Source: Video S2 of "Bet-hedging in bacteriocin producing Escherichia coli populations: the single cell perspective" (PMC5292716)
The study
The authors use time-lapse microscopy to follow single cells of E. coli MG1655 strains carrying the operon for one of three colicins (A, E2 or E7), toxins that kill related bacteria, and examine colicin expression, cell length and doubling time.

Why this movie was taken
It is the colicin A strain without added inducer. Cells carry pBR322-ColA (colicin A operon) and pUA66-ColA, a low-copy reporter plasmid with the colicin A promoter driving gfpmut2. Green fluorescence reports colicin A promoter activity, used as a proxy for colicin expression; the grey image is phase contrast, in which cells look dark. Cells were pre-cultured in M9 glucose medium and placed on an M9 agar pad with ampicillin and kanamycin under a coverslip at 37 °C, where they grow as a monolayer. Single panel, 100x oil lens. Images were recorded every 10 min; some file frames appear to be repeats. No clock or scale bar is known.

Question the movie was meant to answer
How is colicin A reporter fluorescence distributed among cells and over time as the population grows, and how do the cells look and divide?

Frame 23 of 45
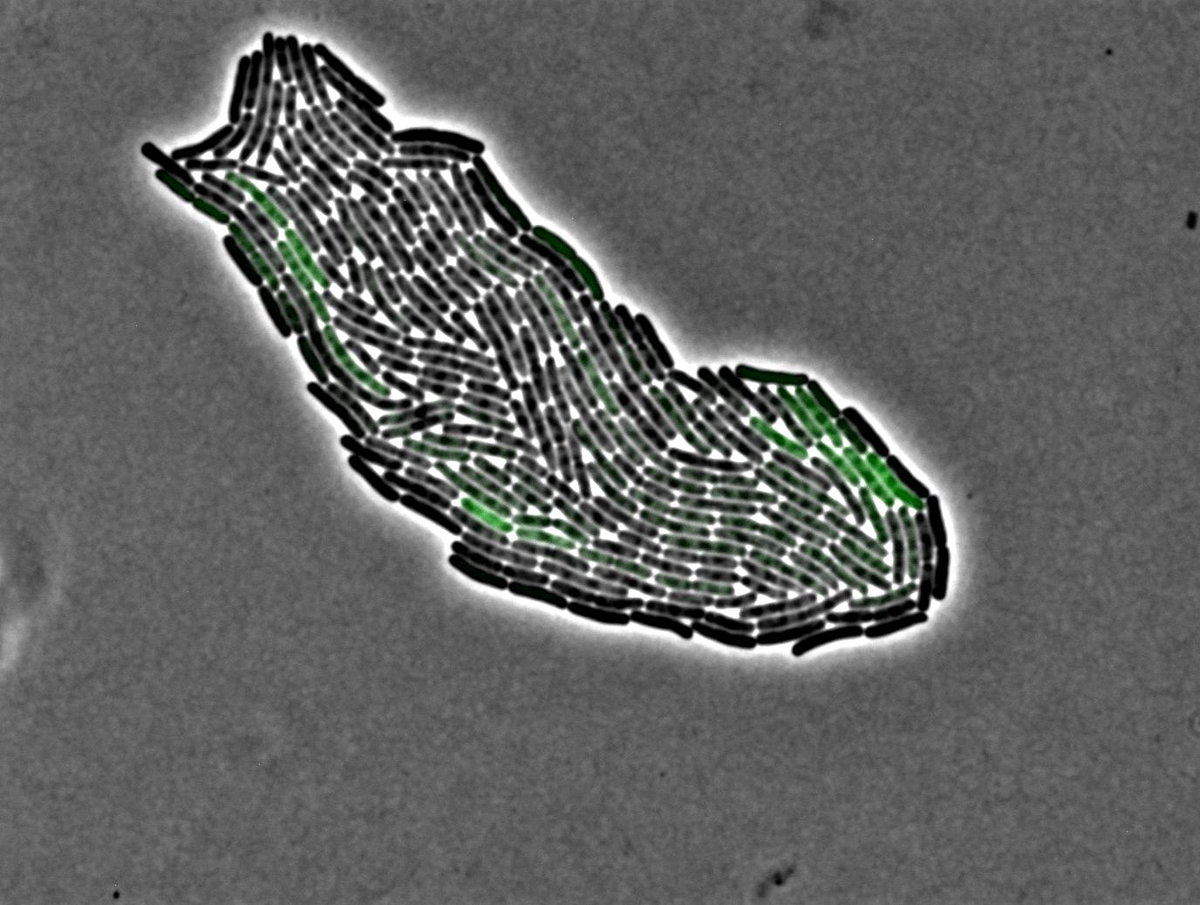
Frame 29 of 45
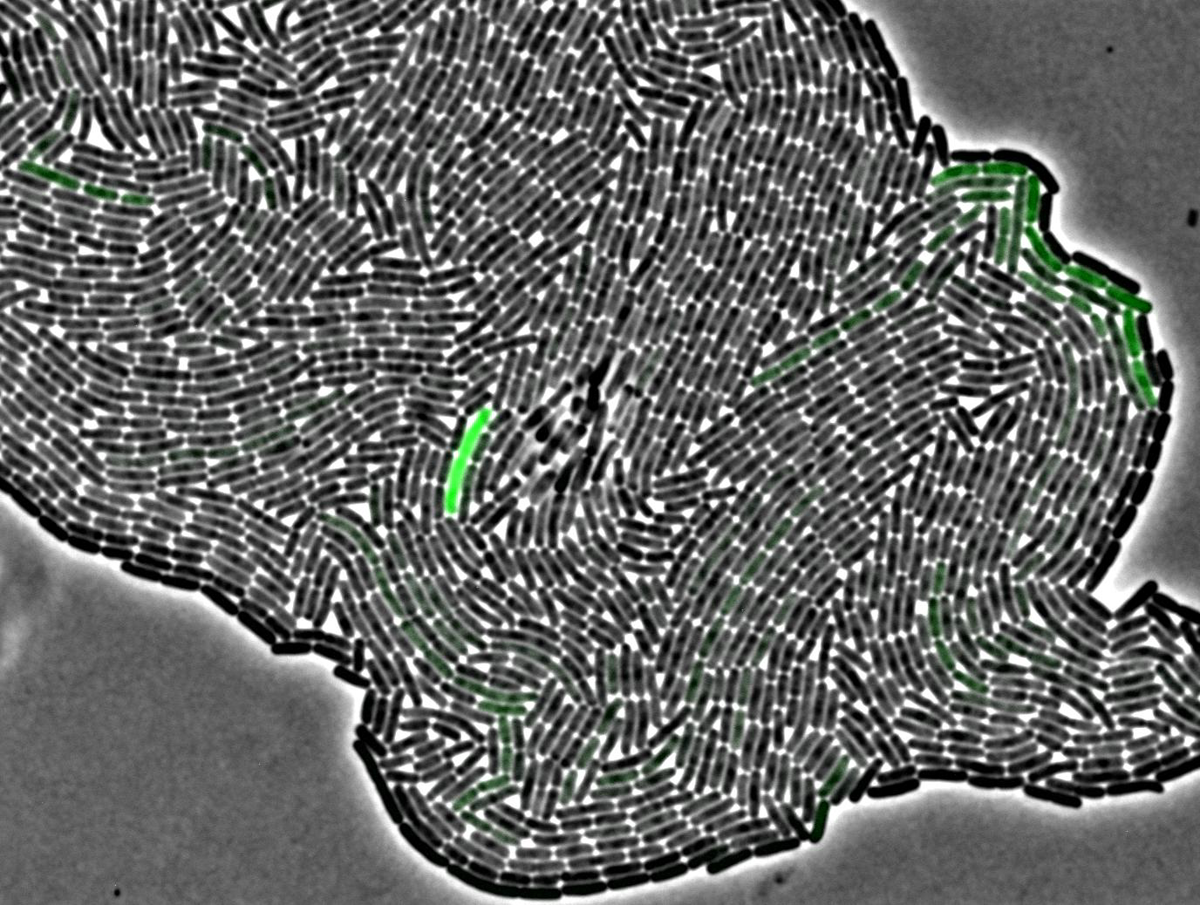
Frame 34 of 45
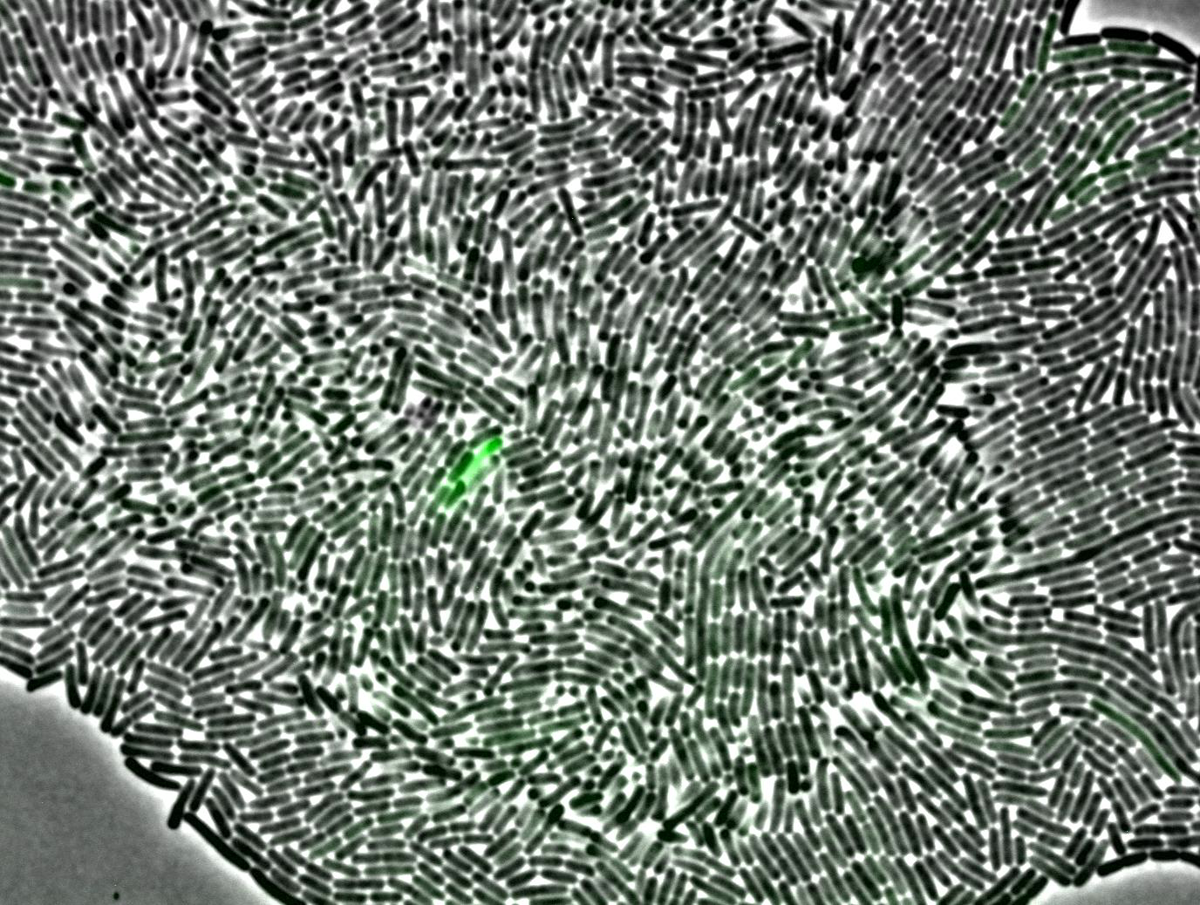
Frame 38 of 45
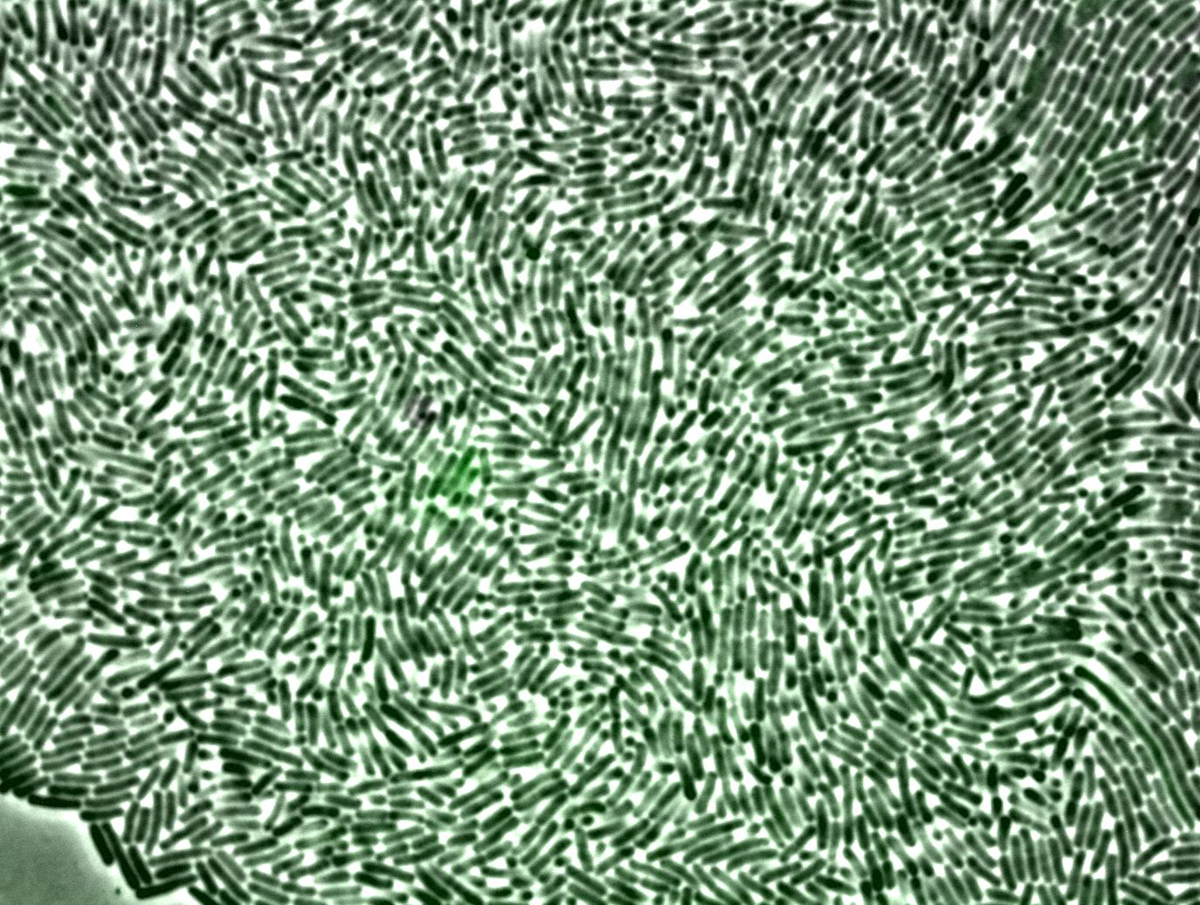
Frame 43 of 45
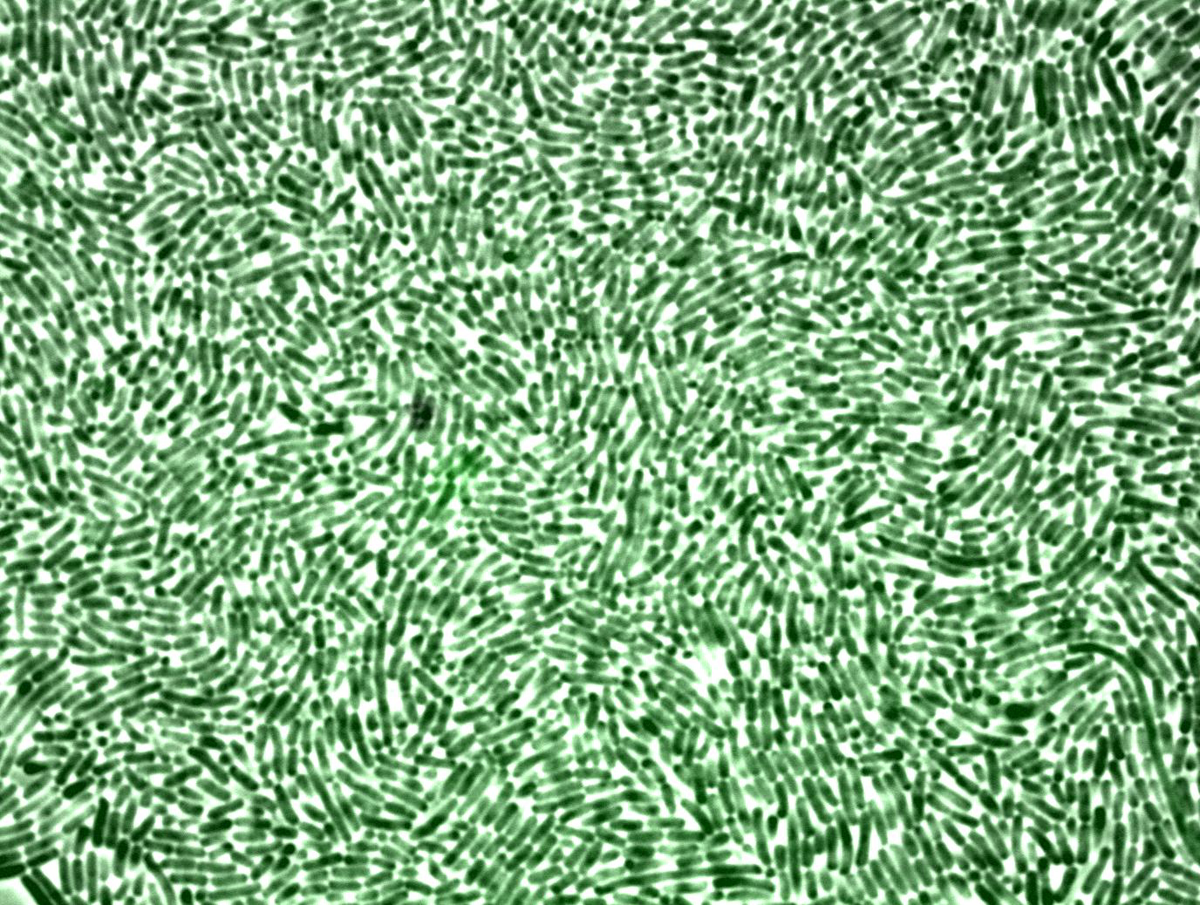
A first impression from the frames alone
Two outcomes of promoter firing: one rod stalls undivided while a bright lineage keeps dividing. Seen: the interior rod goes from faint to very bright between frames 24 and 26, lengthens, then almost stops growing with no visible bright daughters. The bright margin cells keep dividing into strings. Established: SOS can block division through SulA but does not by itself stop elongation. Inference: the stall in elongation may reflect heavier damage or a burden from colicin or lysis protein above some expression threshold. A bright rod in the companion control without a colicin plasmid kept growing, so the stall, rather than the division block, is the candidate colicin effect. This rests on one cell per movie, and the rod may clip at the display maximum.

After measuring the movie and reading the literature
One glowing cell stalls; glowing neighbours keep dividing
One bacterium that suddenly switched on the colicin A reporter stopped dividing and almost stopped lengthening, while a bright group at the colony edge kept dividing; one bright cell in a control without the colicin operon also stayed undivided and slowed, less deeply, so this movie does not show that colicin is the cause.

The tests that would show cause (a damage marker, unclipped light, operon and lysis-gene deletions, many cells) are not in these files, so the cause stays untested. What follows rests on one stalled rod, one dividing lineage and one control rod.

In a colony of E. coli carrying the colicin A operon, one interior cell switches its reporter on abruptly. It lengthens quickly at first, from 94 to 103 pixels between frames 25 and 26, then adds only 8 pixels in four frames (a fixed threshold agrees). The cells around it keep spreading apart by 17 to 33% in area per frame (a rough estimate), so the rod grows at roughly 7 to 10% of its surroundings. No division is visible in green or in phase contrast. Meanwhile a margin cell that also reaches the display limit gives two bright cells by frame 25, then a string whose light is diluted. The observation is real.

The proposed reading, that the growth stall is the colicin effect, leans on a bright control rod that kept growing. Measured, that is half true. In Video S4, without a colicin operon, the bright rod also stays undivided and lengthens 1.16 doublings while its colony makes about 3.6. Just after brightening it nearly pauses, at about 10% of colony rate over four frames, and 0.21 to 0.25 over 12 to 18 frames, before recovering to about a third. Against my reading, the colicin A rod is slower than this over a matched number of doublings. Against the colicin reading, two of two saturated objects measured in Video S6, with colicin A and mitomycin C, extend at about colony rate, although they may contain several cells. An isolated bright E7 rod in Video S3 divides; Video S1 was unusable.

The simplest account is uneven DNA-damage response, which is inferred. A study of an SOS reporter in cells without colicin found two such classes: moderately induced lineages that divide, and highly induced ones with arrested division and lower elongation (PMC9136515). That also qualifies the premise that SOS cells simply keep elongating. What is left as new is one example at a colicin promoter.

The source paper reports elongated, slower expressers on average and invokes SOS, but nothing I viewed follows this rod or contrasts the outcomes; Fig S3 shows only low to moderate expression. Its statement that fluorescent control cells are not elongated sits poorly with one rod in its own Video S4. The rod's fate after frame 30 is hidden because the colony piles up. An extra colicin A contribution remains possible but unshown.

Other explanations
1) Colicin or lysis-protein burden adds to the stall: 23%. For: the colicin A rod slows more deeply than the 1 control rod. Against: marked slowing occurs in S4 without the operon; in S6 two clipped bright objects lengthen at about the colony rate of 0.082 doublings per frame: 87, 110, 131, 166, 217 px (frames 38-54) and 60, 83, 102, 124 px (frames 46-58). Limits: these objects contain or may contain side-by-side cells, so they are not strict single-cell rates, and mitomycin C differs from spontaneous induction. 2) Crowding in the colony interior before buckling at frame 29: 12%. For: position and timing. Against: surroundings still expand 17-33% per frame and neighbours remain short. 3) Measurement artefact (clipping, threshold, tilt): 5%. Against: half-peak and fixed thresholds agree and the phase image shows one undivided outline. Clipping widens a bright rod, so the true growth may be even less. Death or lysis near frame 31 cannot be tested.

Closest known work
Nearest, opened (passages): PMC9136515. Same: with an SOS (PsulA) reporter, lineages with moderate SOS keep dividing, while high-SOS lineages have delayed or arrested division and lower elongation rates. Differs: sulA promoter; the clear high-SOS class was in a strain with replication-dependent chromosome breaks; no colicin. Left as new: only a single example at a colicin A promoter. Source PMC5292716 (opened): elongated slower expressers as averages. PMC2994835 (abstract only): heterogeneous LexA-regulated promoters including colicin genes. PMC4353708 (abstract only): single-cell time-lapse of the colicin E2 operon; may hold elongation data that I did not read.

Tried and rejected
Repeated frames as the cause: rejected, frame differences of 37-64 grey levels through frames 25-30. Threshold effect: rejected. General growth halt in the interior: not favoured, local expansion continues, though that estimate is rough. Brightness threshold separating the two fates: not testable, both clip. Isolated E7 rod in S3: divides around frame 28. Isolated E2 rod in S1: merges with neighbours, not usable. Lysis at frame 31: not testable because of piling up.

